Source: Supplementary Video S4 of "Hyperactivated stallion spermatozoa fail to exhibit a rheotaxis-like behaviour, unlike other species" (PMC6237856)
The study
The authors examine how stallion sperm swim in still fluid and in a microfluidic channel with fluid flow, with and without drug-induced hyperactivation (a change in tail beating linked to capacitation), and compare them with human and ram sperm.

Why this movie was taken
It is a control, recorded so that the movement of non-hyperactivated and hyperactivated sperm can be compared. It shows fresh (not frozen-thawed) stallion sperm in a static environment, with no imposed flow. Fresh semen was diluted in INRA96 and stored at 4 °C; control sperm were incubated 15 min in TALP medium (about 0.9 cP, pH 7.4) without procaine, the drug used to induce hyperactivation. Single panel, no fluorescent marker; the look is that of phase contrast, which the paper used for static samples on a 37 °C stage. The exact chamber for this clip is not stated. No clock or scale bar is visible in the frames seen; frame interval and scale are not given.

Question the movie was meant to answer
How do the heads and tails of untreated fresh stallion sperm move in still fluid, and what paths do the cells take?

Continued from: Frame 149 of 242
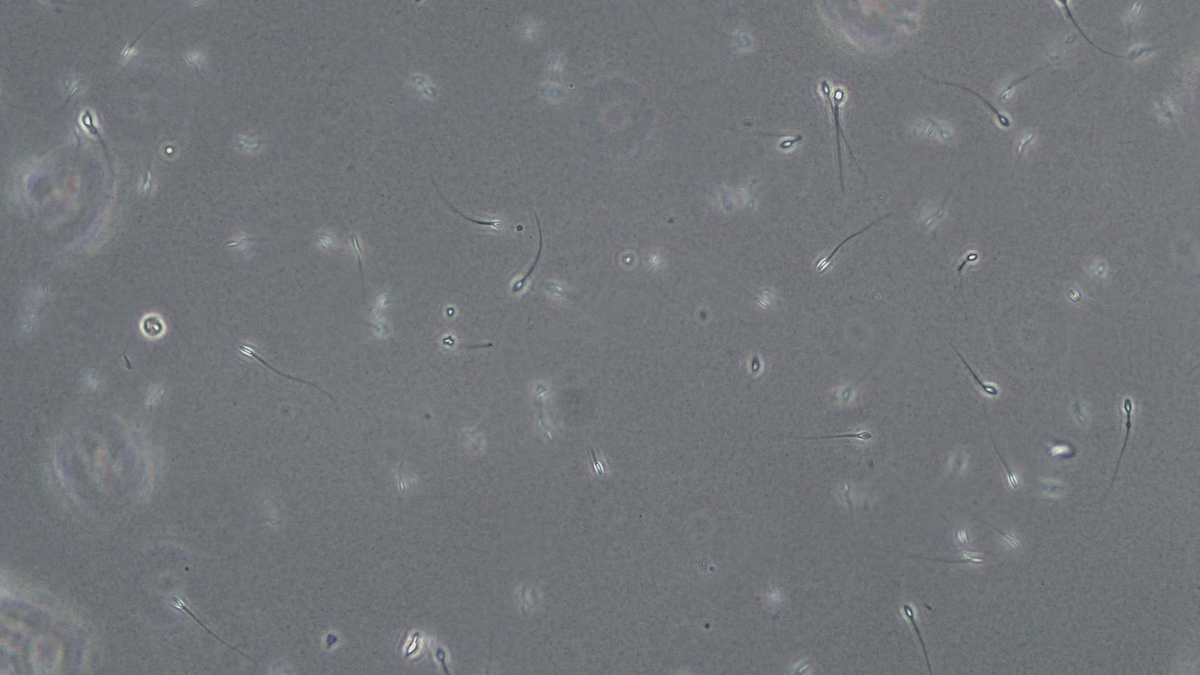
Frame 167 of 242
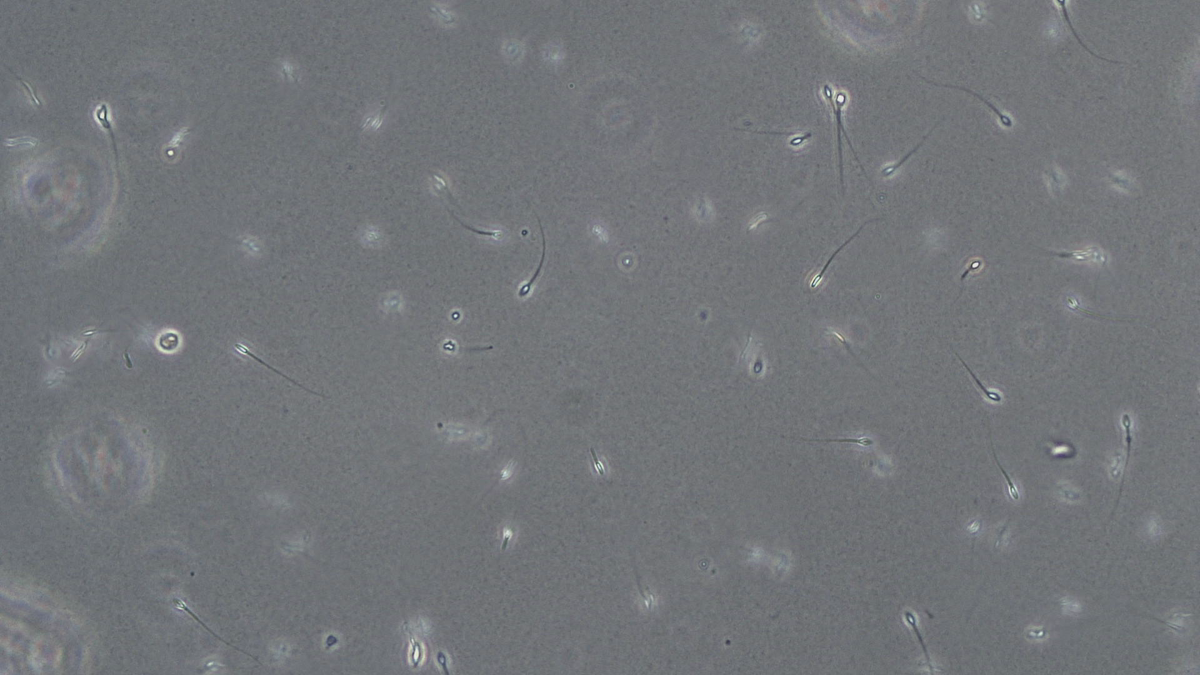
The swimmers generate enough force to move loose bodies, shown best at left. Two sperm converge on the round, tailless body there. One comes straight down in fairly even steps. The other travels obliquely for roughly seven head lengths, passes beside the body and barely turns, with its head alternating between a paired sliver and a blurrier profile. Steady thrust with yaw or rolling fits, although the first sperm's path becomes ambiguous as it meets the body. Just below, a blurred sperm circles in a small loop, so straight and circling swimmers share the same neighbourhood.

The round body hardly moves until they arrive, then shifts by most of its own diameter within a few frames. That favours contact or wake flow, since the slow drift of nearby particles is far smaller over the same time. The upper-left settled sperm's head also shifts slightly as a swimmer passes, while its tail follows passively.

The left settled sperm's S-shaped tail relaxes to nearly straight, with no clear repeat. Sustained beating is therefore unlikely; passive bending or turning fits. The attached pair persists.

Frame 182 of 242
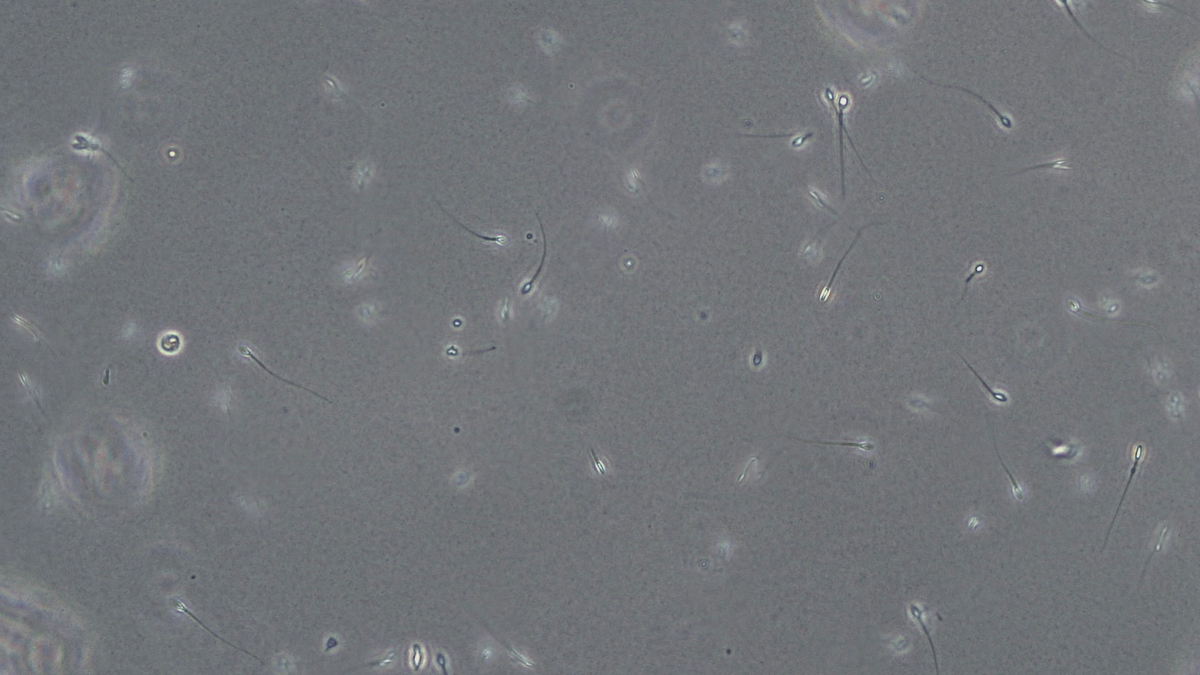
Swimmers again move settled neighbours. At upper left, one swims from the small round particle to the settled sperm, where its advance slows. The settled cell initially keeps its oval profile. After a second swimmer arrives from above, the head profile changes and the cell shifts by about one head length, its tail swinging outward. Contact or wake flow probably loosened and turned a weakly held body, although overlapping cells hide which one pushed.

At far right, the settled sperm moves tail-first by about two head lengths, mostly over four frames while swimmers lie along its tail. That supports local pushing, on top of the slow shared drift.

Another swimmer moves from beside the attached pair toward the straight-tailed sperm's tail, advancing head first along a gently curved path, while blurred cells left of centre and near the centre make most of a turn or more in small circles. Straight and one-sided propulsion thus persist together. The left settled sperm's tail gently curves again without obvious contact, slowly and without repeating, so beating is not established. The round body barely moves once the swimmers have left, which fits its earlier jump being a push.

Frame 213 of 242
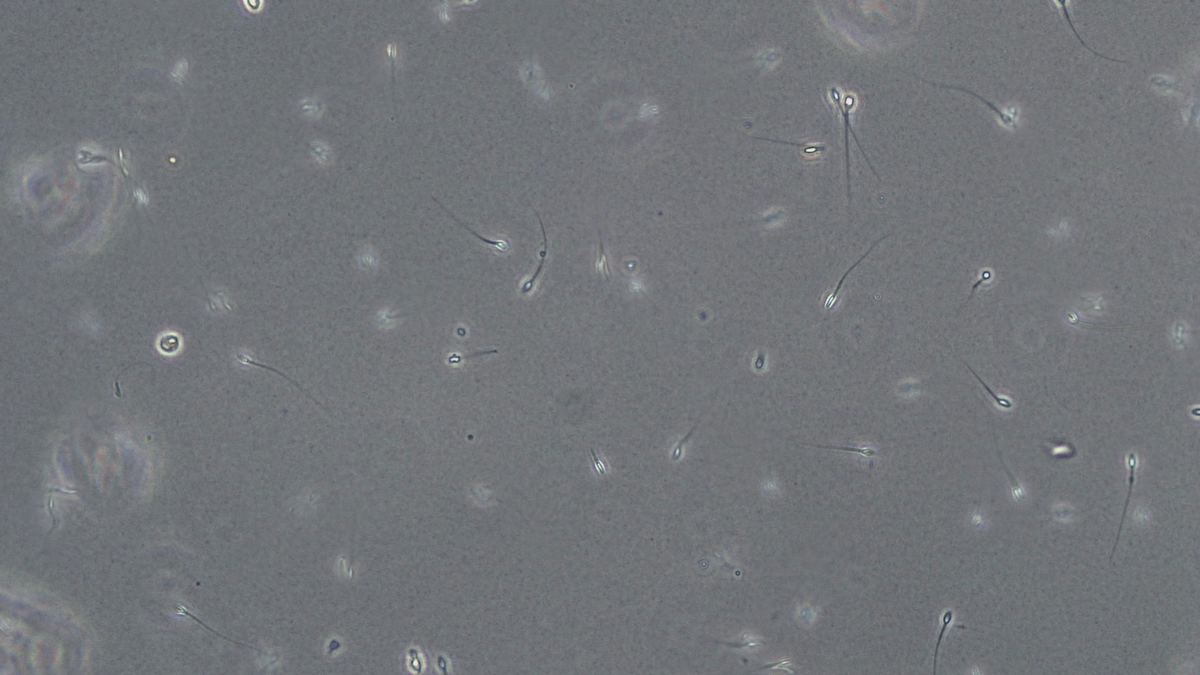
Both swimming modes continue, and each now has a clear example. One cell runs from beside the settled sperm below the attached pair, past a short-looking cell and on toward the centre, covering about 15 head lengths in nearly equal steps on an almost straight path with its tail trailing. Such steady heading fits a symmetric beat or one averaged by rolling. Over the same 31 frames, two blurred cells left of centre each loop more than one and a half times, in opposite senses. In mouse sperm the sense of circling depends on which side of the cell faces up (PMC4354980), so opposite senses need not mean different beats.

The left settled sperm's tail straightens slowly, then curves again without visible contact. The change is gradual and does not repeat rhythmically, so slow turning of a curved tail fits as well as weak active bending.

At lower right, a settled sperm's head swings sideways when a swimmer reaches it, while its far tail hardly moves; it then keeps the new orientation, as a passively pushed, tail-held body would.

Several small particles and the attached pair shift slightly in a similar direction while the arched central sperm stays fixed, which fits slow drift of loose bodies in the fluid.

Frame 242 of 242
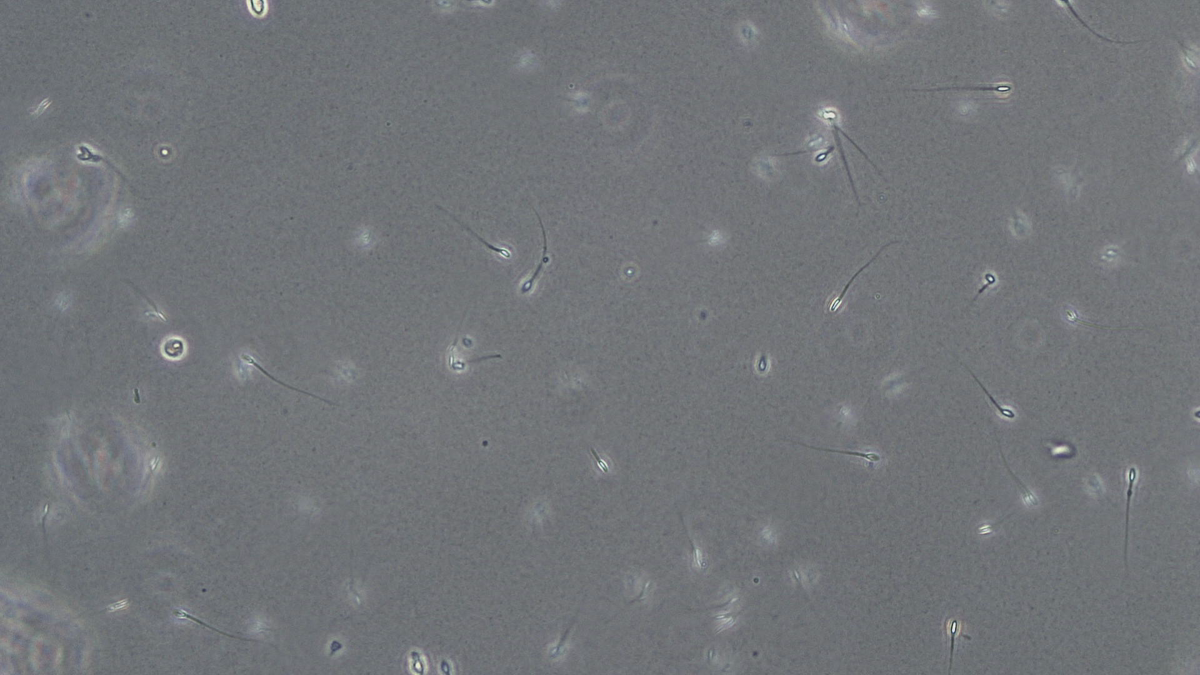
Untreated swimmers end the clip as they have run throughout, some nearly straight and many in circles. The cell that reached the centre continues head first, tail trailing, for about 14 more head lengths toward the bottom edge, its path only gently wobbling. Several blurred sperm meanwhile complete a turn or more on small loops. Circling therefore occurs without procaine, and it need not mean hyperactivation; whether these cells also beat with the deep, lopsided bends of hyperactivation is unresolved, because their tails are out of focus.

Settled cells mostly yield to this traffic. The sperm beside the attached pair changes its head profile before any swimmer reaches the pair, so tilting there has another cause. Later, while a swimmer lingers at the pair's heads, the heads merge into one bright profile while the tails stay splayed, so the pair has probably tilted as a unit. The settled sperm at upper right swings its head by about one head length and turns edge-on just after swimmers crowd its head.

The left settled sperm's tail is met by swimmers and bends slightly, then relaxes, so pushing is the simpler cause. Particles and settled cells shift slightly, mostly together, so slow drift continues.

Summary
Stallion sperm swim by ATP-powered dynein sliding the axoneme's microtubules, which bends the flagellum in travelling waves. With negligible inertia, a cell advances only while it beats. No clock or frame interval is given, so times are frame numbers.

From the start the population splits into swimmers, mostly blurred at other depths, and focused, near-stationary cells probably settled on a surface. The swimmers follow a range of paths. Many loop repeatedly on circles about two and a half to three head lengths across, roughly 13 to 20 frames per turn, in either sense; one near the centre loops for most of the movie. Others follow broader arcs, and a minority run nearly straight for tens of head lengths, such as one cell followed from frame 176 to 242. Swimmers typically cover about half a head length per frame. Straight swimmers' heads swing side to side every few frames and alternate between narrow and broader or paired profiles, fitting yaw or rolling. Swimmers head in all directions, as expected without flow.

Several settled cells shifted or turned as swimmers passed. Their tails changed shape in single steps or slowly, without rhythm. Most loose bodies also crept in a shared direction, by about one to a few head lengths over the movie, while the arched central sperm stayed anchored.

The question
Largely answered for paths, only partly for tails. Untreated motile sperm do not share one path type: of the path stretches that could be followed, about half were tight circles, over a quarter broad arcs and about a fifth nearly straight. Circling cells stay in the field longer and blurred cells can be lost, so these shares are rough. Straight runs fit a symmetric beat or an uneven one averaged by rolling; circles fit an uneven beat with little rolling, as reported in mouse and bull sperm (PMC4354980, PMC8387022). The frames do not show rolling directly. Heads swing within two to four frames, too near the frame spacing for a beat frequency, and no bending wave is resolved. Many cells hardly travel and show no sustained beating. Without scale or timing there is no absolute speed. The paper's procaine clip of fresh sperm has far fewer travelling cells, but some also loop on circles of similar size, so circling alone does not separate the treatments.

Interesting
Tight circling in an untreated control is the clearest unexpected behaviour. The circles are narrower than the tail is long, and the circlers are the more blurred cells, while straight swimmers are nearer focus. Circlers may be held near another surface or roll too little to average an uneven beat. Confidence is high for the circling, low for the cause. High-speed imaging of head rolling at known depths, in deeper and shallower chambers, would test it.

Swimmers may mobilise settled cells and debris. The round body jumped when sperm reached it (by frame 167), and the far-right sperm moved several head lengths tail-first over the movie. Confidence is moderate for local pushing, because slow drift also contributes; the arched sperm's fixed position argues against stage movement. Tracking beads with motile and immobilised sperm, in a sealed chamber, would separate these effects.

Two sperm stayed joined at the heads until the end, even as the pair apparently tilted (frame 242). This could reflect membrane adhesion or agglutination. Confidence is high for persistent association, low for the cause. Gentle shear, lectin or antibody labelling, and comparing fresh with stored semen would help.

